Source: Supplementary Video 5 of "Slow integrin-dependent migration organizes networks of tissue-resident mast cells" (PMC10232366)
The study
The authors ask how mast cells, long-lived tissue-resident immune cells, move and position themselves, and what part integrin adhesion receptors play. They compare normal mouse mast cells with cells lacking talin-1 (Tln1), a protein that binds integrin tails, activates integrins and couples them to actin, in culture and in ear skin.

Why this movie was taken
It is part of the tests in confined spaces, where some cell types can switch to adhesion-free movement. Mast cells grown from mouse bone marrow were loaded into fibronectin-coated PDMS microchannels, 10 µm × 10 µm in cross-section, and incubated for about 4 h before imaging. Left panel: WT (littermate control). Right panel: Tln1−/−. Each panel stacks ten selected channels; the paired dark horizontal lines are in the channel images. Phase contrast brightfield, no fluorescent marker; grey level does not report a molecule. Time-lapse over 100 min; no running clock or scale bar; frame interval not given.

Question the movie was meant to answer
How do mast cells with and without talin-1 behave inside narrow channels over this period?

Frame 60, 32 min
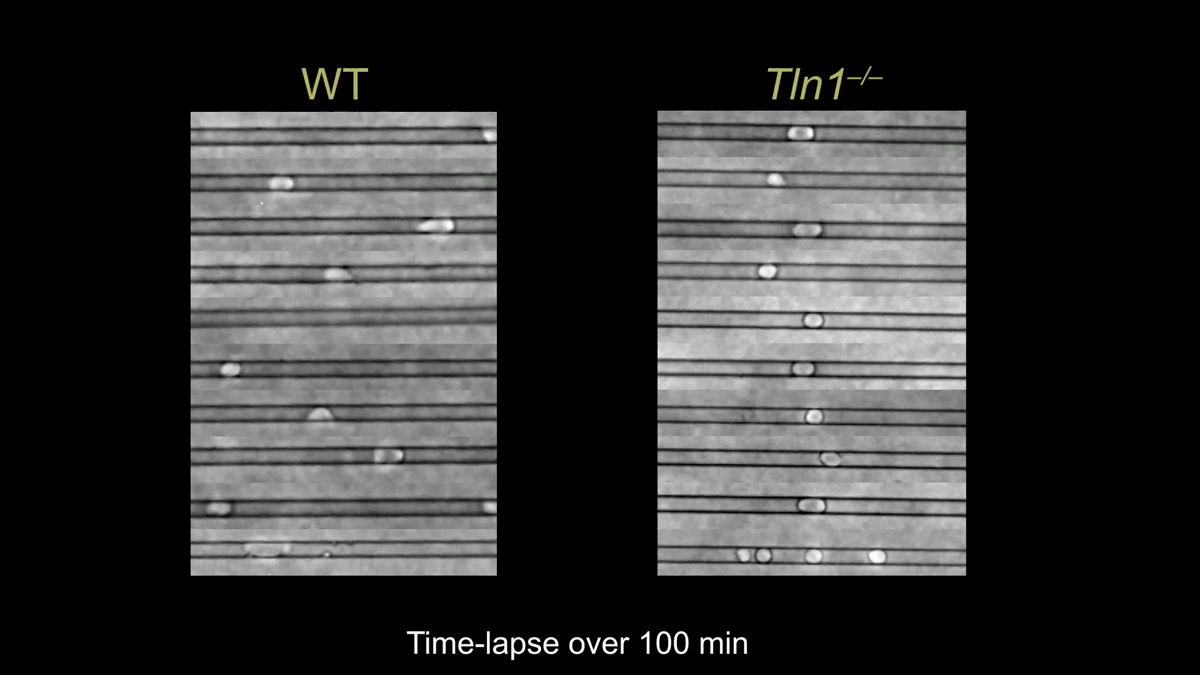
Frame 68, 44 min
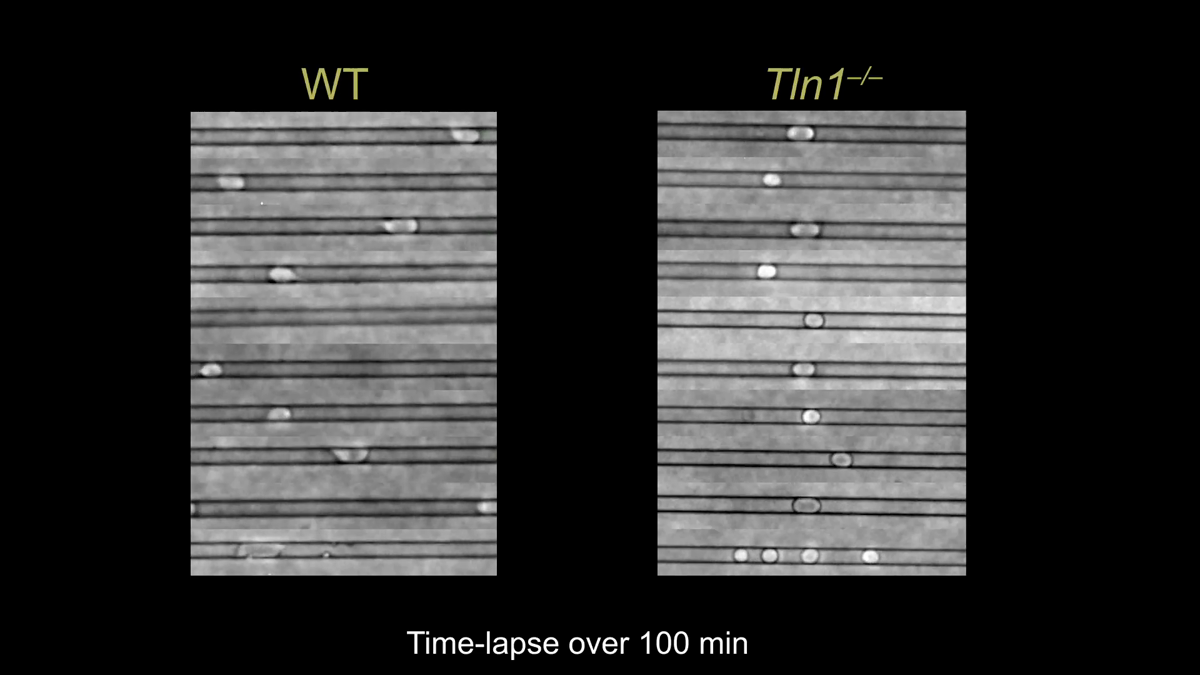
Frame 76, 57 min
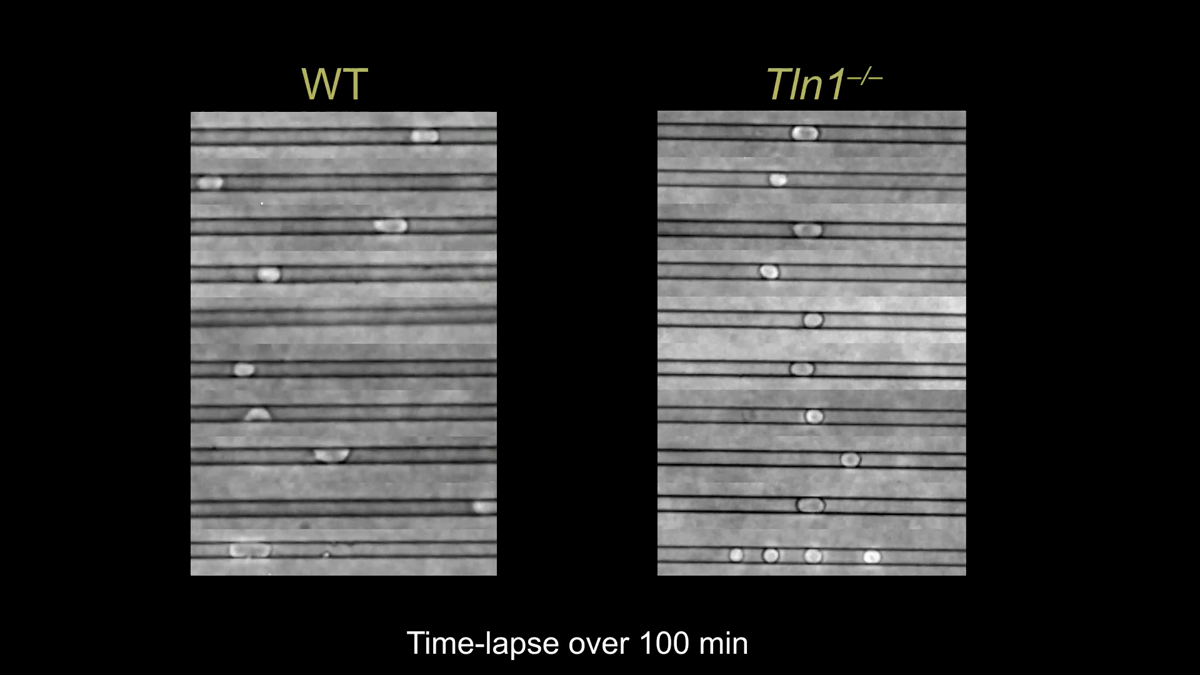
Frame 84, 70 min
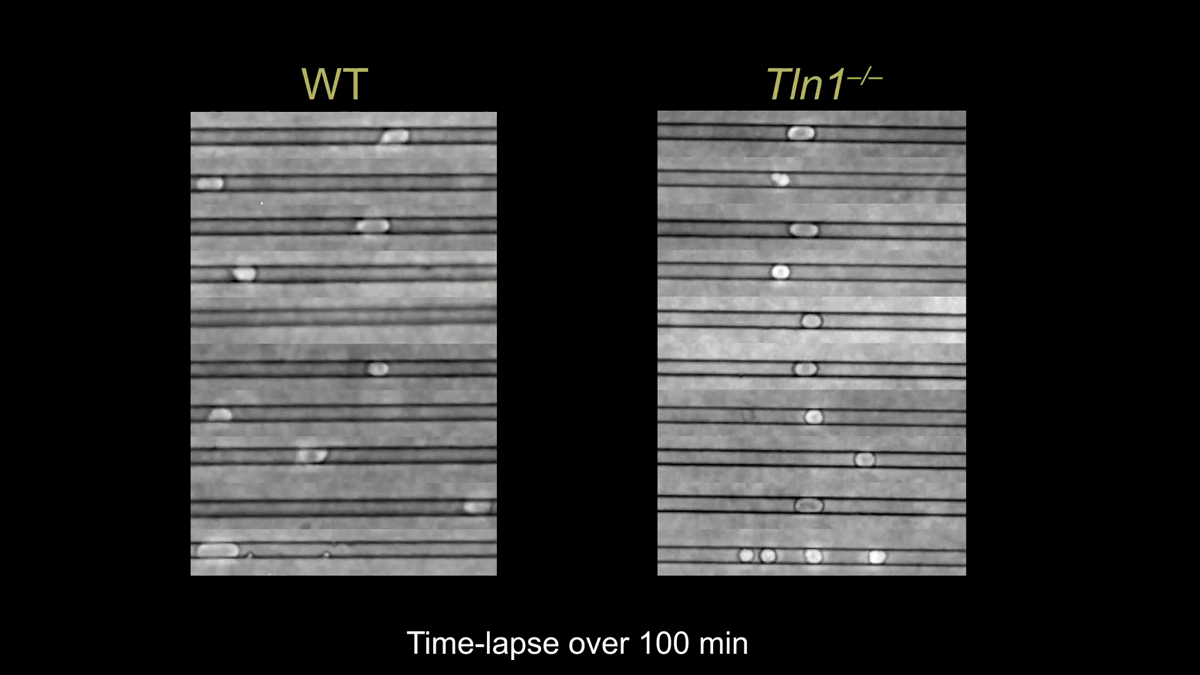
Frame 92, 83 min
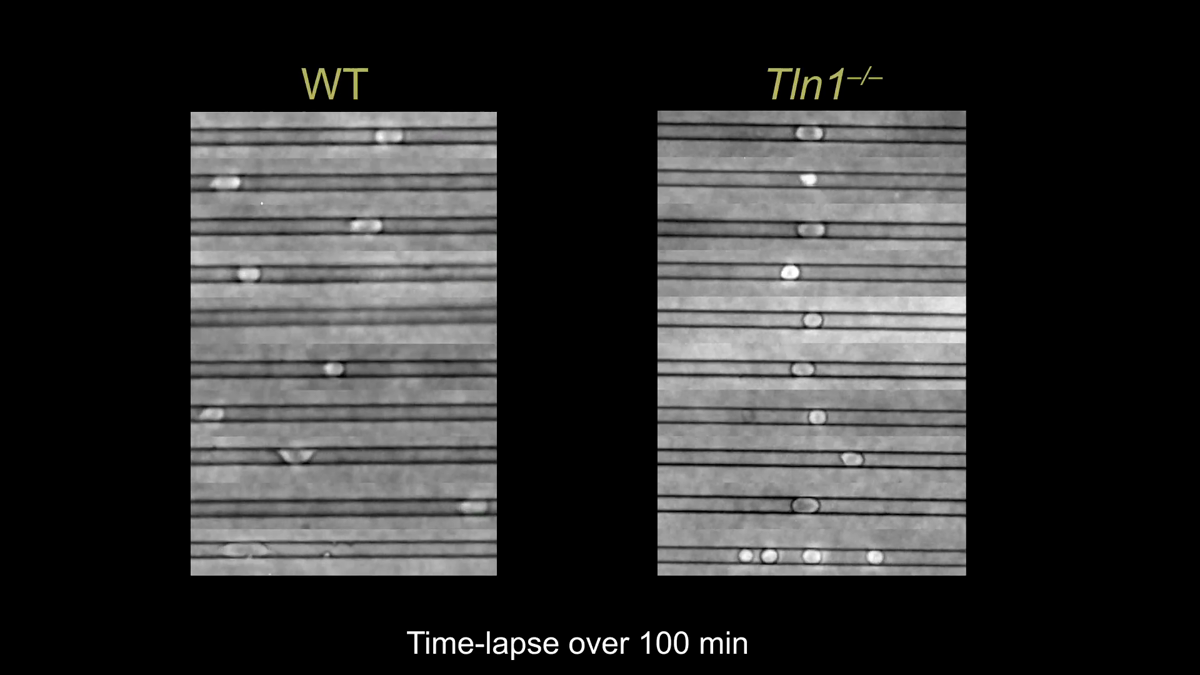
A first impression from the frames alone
WT stalls and reversals cluster at a place rather than at a time. Seen: the lowest cell stops advancing at about 29-30 min, the second-channel cell at about 48-57 min, the fourth-channel cell at about 71 min and the seventh-channel cell after about 83 min. Each is then within roughly 10-40 µm of the same end of the view, and afterwards it hovers or turns back. The sixth-channel cell also turns around after leaving at this end, if it is the same cell. The notes describe the shared direction as breaking down over time. Inference: a positional cue may exist, for example a channel mouth, a change in coating or geometry, or the flat part of a nutrient or factor gradient. Exceptions: the cell in the fifth channel and the leader in the ninth exit, and the top cell stalls mid-channel from about 73 min.

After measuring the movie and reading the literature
Mast cells stop near one picture edge
In this movie 4 of the 7 normal mast cells that reach the left end of the picture stop and back up there, more than their behaviour elsewhere predicts, but the channels are separately timed crops, so it is unknown whether this end is a real place in the device or a result of how the clips were framed.

What cannot be tested comes first: a positional cue needs the true place of each crop along its channel, and the movie does not give it.

Normal mast cells creep leftwards through the view and then differ. Of seven that reach the last 45 µm, four (WT2, 4, 7, 10) stall and back up there, two pass straight out, and WT6 leaves before a cell, perhaps the same one, comes back. The cluster is not exclusive: three tracks stall at 135-196 µm and the WT6 cell turns again near 133 µm.

My first analysis favoured clip age over place. The age-matched stall difference is 0.07 (-0.16 to 0.25), while late minus early at matched place is 0.31 (0.16 to 0.44). A test suited to the question disagreed. Starting each simulated cell at its real entry to the zone and drawing age-matched velocities from elsewhere predicts about 1.2 stalling and 0.6 backing cells, against four and four (P=0.013 and 0.001). Keeping one donor per cell does not remove this, and of six zones only the leftmost stands out. The zone was chosen after seeing the data, donors are few and mostly left-moving, and n is seven. Place in the view therefore matters, but late slowing does too; 'rather than at a time' is not shown.

The movie is an edited stack. Wall jitter assigns nine of ten WT strips to two groups: five strips with five start frames, and four with three. Both walls give the same lags. Two other checks failed or lacked power. Shared frame numbers are therefore not shared moments. Whether crop position also differs is inferred from cells aligned at the right edge in WT and the centre in KO. Re-timing within one common window would look the same in WT, so a real device position survives.

I favour ordinary reversals plus framing (about 50%) over a real place effect (about 30%), of which an unseen channel end is the plainest form. Turning at channel ends is already described in other cells, and repolarization at tapers too. The source reports invasion and mean speed only. Its 10 min interval matches the plotted speed, so the printed 100 min is probably about sixfold short, though WT5 would then exceed the plotted range.

Seen: stopping and backing in four of seven cells. Untested: device position, cause and mechanism. Uncropped recordings with marked ends would decide.

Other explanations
1. A real place effect (channel mouth or end, geometry, coating, gradient), about 30%. For: 4 of 7 entrants, P about 0.001 for backward bouts, only the leftmost of six zones flagged. Against: 2 of 7 pass cleanly, 3 tracks stall elsewhere, no mouth visible; zone picked after seeing the data; n=7; donors are only 5-9 cells at sampled ages and are mostly left-moving by selection, so the null may be too persistent. Cells were pipetted into each access port, so a one-sided loading gradient is not established.
2. Age or shared-time slowing plus chance, about 15%. For: late-minus-early stall 0.31; in strips 1-5 hand-picked onsets for WT1, 2, 4 are 65, 59, 63 on the recovered clock, at different x. Against: WT3 is 32 and WT10 is 18 in its own group; age-matched simulation does not yield 4 of 7 easily.
3. Meeting cells from the other port, about 5%. For: both ports loaded. Against: none seen at left in sampled frames; off-crop cells unseen.
4. Tracking or focus artefact: unlikely; turns are in raw kymographs and wall contrast is steady.

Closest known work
Nearest: PMC3261140 (opened at passages) says that in earlier chemoattractant-free devices cells turned back at the distal end of microchannels. Same: turning at one stretch of a channel. Differs: other cells and a known end; here no end is visible.
PMC3112217 (opened at passages): endothelial and epithelial cells repolarize at tapers; random repolarization with distance is allowed for. Differs: designed taper.
PMC6474329 (opened at passages): dendritic cells in microchannels, speed; no place-dependent turning found in passages.
PMC7066204 (opened at passages): self-generated gradient theory, no mast cells in passages.
PMC11495937 (abstract only): reversal under fluid force.
Left as new: only that 4 of 7 mast cells do this in one view zone; no mast-cell microchannel paper other than the source was found.

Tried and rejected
My earlier claim that the cluster vanishes with age matching: the simple contrast (0.07) agrees, the entry-conditioned simulations do not. A first simulation without conditioning on entry gave P 0.043 for stalls and 0.003 for backward bouts. Linear speed model: -0.92 µm/frame per 10 frames (-1.55 to -0.33), -0.15 per 50 µm (-0.95 to 0.83). Lag-zero jitter matching misled until lags were scanned. Brightness and still-cell x-jitter did not confirm lags; the latter also failed at lag 0, so it lacks power. Automatic KO tracks 3, 6, 9 and 10 jumped, so no KO speeds are used. Absolute x could not be found.

